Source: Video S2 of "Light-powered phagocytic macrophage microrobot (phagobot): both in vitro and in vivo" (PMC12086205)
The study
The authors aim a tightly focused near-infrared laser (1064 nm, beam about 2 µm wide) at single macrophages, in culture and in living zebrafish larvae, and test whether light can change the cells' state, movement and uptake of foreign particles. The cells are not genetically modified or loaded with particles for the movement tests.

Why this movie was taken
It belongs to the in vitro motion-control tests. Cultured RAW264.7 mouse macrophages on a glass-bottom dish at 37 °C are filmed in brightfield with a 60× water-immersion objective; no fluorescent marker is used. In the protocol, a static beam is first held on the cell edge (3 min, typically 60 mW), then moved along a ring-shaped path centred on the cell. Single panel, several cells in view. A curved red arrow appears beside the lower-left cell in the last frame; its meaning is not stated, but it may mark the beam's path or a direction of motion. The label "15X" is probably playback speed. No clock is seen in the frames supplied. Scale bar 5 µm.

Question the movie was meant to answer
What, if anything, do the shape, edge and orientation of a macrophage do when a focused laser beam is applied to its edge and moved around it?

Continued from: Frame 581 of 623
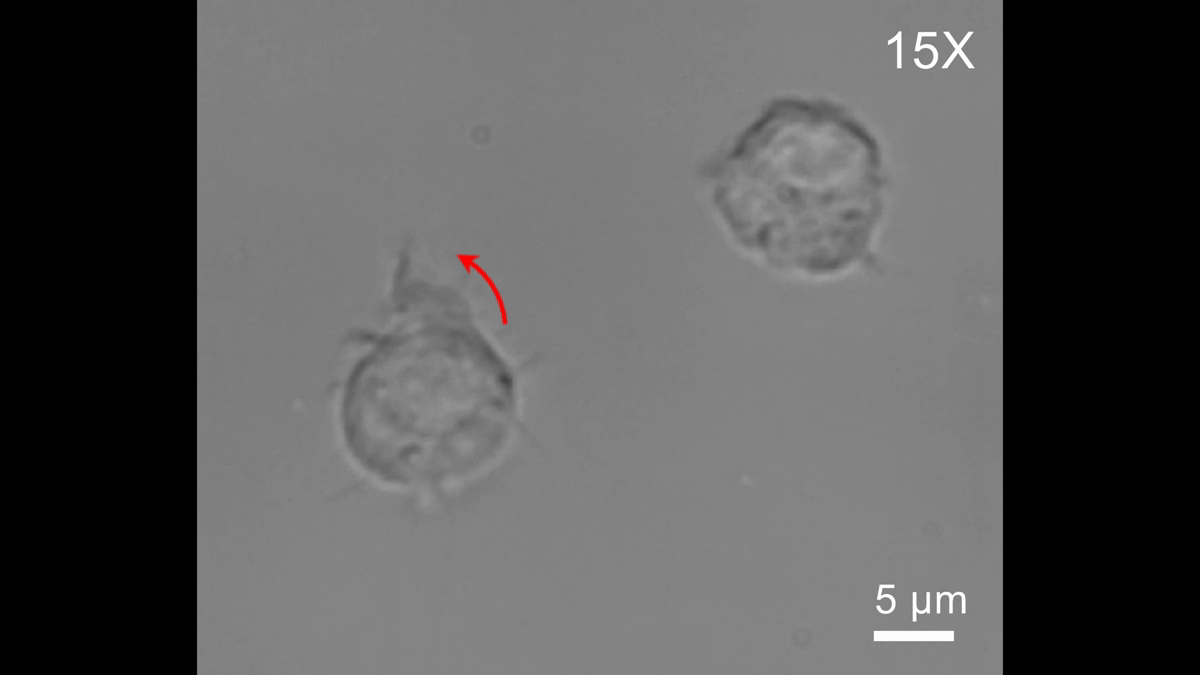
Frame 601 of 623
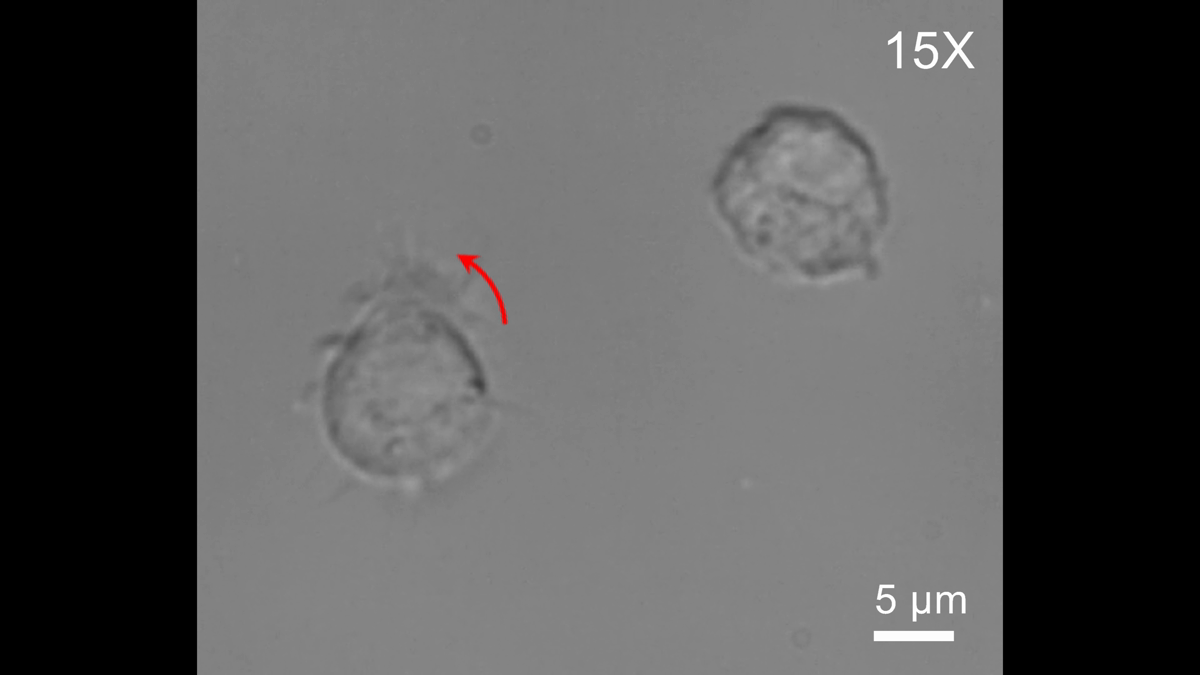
The target macrophage now moves its body sideways and slightly into the base of its front. The granule-bearing flank moves about 1.6 µm and the opposite flank about 1.2 µm, fastest early, continuing the sideways shift already under way. The neighbour's body and nearby debris stay put. A thin process trailing from the granule flank looks like a retraction fibre, as expected if myosin pulls a partly attached edge across the glass.

The upper body margin advances about 1 µm into the neck while the front sheet keeps its reach, probably as cytoplasm moves into an anchored protrusion. The sheet's dark process fades to fine strands and a small projection appears on its counterclockwise shoulder, but focus contributes, so collapse or new growth is uncertain.

The vesicle-to-granule line keeps its angle, so this is translation, not rotation. Its direction fits the counterclockwise arrow, but no dot locates the beam.

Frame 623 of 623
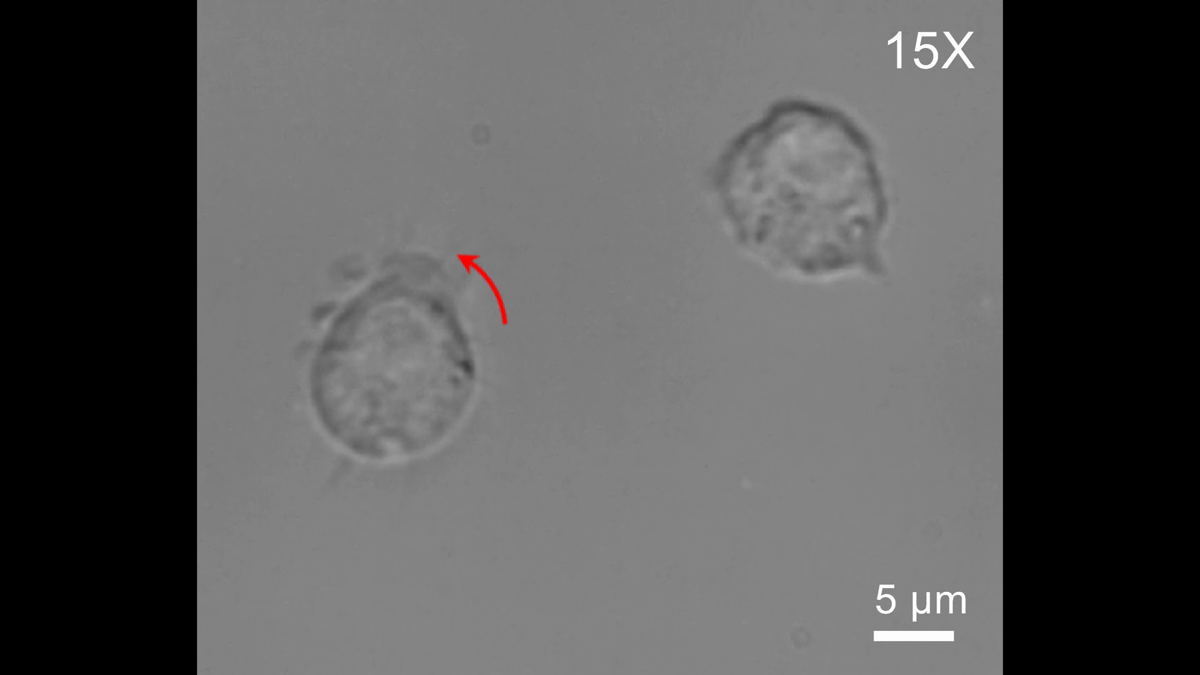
The target macrophage ends by drawing its body into its front. Its rear and the dark granule on its flank both advance about 1.3–1.5 µm, in small steps spread through the interval, and the body drifts somewhat sideways too, while debris and most of the neighbour hold still. The front sheet keeps its reach but rounds into a low, ruffle-like cap as its thin processes fade, partly with focus. Probably myosin pulls up the rear while cytoplasm fills an anchored front. The trailing strand beside the granule disappears, as expected if a retraction fibre detached. Small bodies on the opposite margin move frontward, against counterclockwise turning, so this is again mainly translation.

The neighbour sharpens its corner into a tapered process, showing that spontaneous protrusion continues, but it does not crawl.

Over the movie, the target's front travelled about 140° round the cell, counterclockwise. The body followed by crawling about 9 µm, and its internal markers turned the same way by perhaps 40–55°, partly through cytoplasmic flow. Agreement with the dot supports light guidance, but one cell and an unseen beam cannot separate optical force, heating or spontaneous polarity.

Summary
Macrophages move by balancing actin-driven protrusion at a front against myosin tension in the cortex and grip on the surface. No clock is shown, so times are frame numbers. The target begins round and unpolarised (75). A process about 1 µm long appears beside the first dot within a few frames (by about 85), becomes a corner (167) and a taper (169), and is a granular lobe about 5 µm across by 195, probably because cytoplasm flows through a weakened cortex while actin builds the margin. From 217 to 343 the lobe withdraws on one side and rebuilds counterclockwise, becoming a cone with thin processes. By 377 the rear is following, and the body then crawls on to the end without a clear stop. By 623 the front is a low, ruffle-like cap, about 140° counterclockwise from where it began. The body has moved roughly 9 µm. The neighbour moves only about 1–2 µm and forms small processes.

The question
The movie answers this partly. A macrophage can form a local protrusion at the marked edge (85–195), carry it around its margin (217–343) and then crawl after it (377–623). Its shape changes from round to pear- or flask-shaped. Polarity reorients far more than the body: the front turns about 140°, whereas internal and attached markers turn about 40–55°, mostly before 461 and partly through cytoplasmic flow. The four dot positions also span about 140°, so front and marker agree in direction and extent. Their order is less clear. The first process follows the dot, but at the three later sites protrusion had already begun when the dot was drawn (223, 377, 541). Two companion movies help: the dot is labelled as the laser in Video S1, and in Video S3 a macrophage builds a new front after the dot is moved to its opposite side. Even so, some RAW macrophages on glass polarise without any gradient (about 9% in one study, PMC7259666). One target and one less active neighbour therefore cannot exclude spontaneous polarity, or separate optical force from heating. Heating is plausible, since near-infrared temperature gradients guide axons through calcium entry (PMC4962095).

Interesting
First, the front outlasts the dot (287, 461) and the cell crawls at a steady pace with no dot drawn (461–541). This could mean a self-sustaining front that needs only a brief cue; in RAW macrophages a feedback loop including PI3K, Rac and actin maintains polarity without a gradient (PMC7259666). Confidence is low to moderate: a missing dot here may not mean the beam is off, but in Video S1 processes grow and persist after the label reads "laser off". Logged shutter times with a Rac biosensor would test it.

Second, the protrusion starts as a thin process (85), swells into a granule-filled lobe (195) and later becomes a sheet with thin processes (343, 513). The cell may switch between actin-driven and pressure-driven protrusion. The shape change is fairly certain, the mechanism is not. LifeAct and paxillin imaging, with blebbistatin or Arp2/3 inhibition, would distinguish them.

Third, the front re-aims well before the body translates substantially (217–343, then 377). Grip on the glass may be the slow step, which would argue against the beam simply dragging the cell. Confidence is moderate for the order, low for the cause. Varying adhesiveness, inhibiting myosin and comparing matched heating without a focused trap would test it.

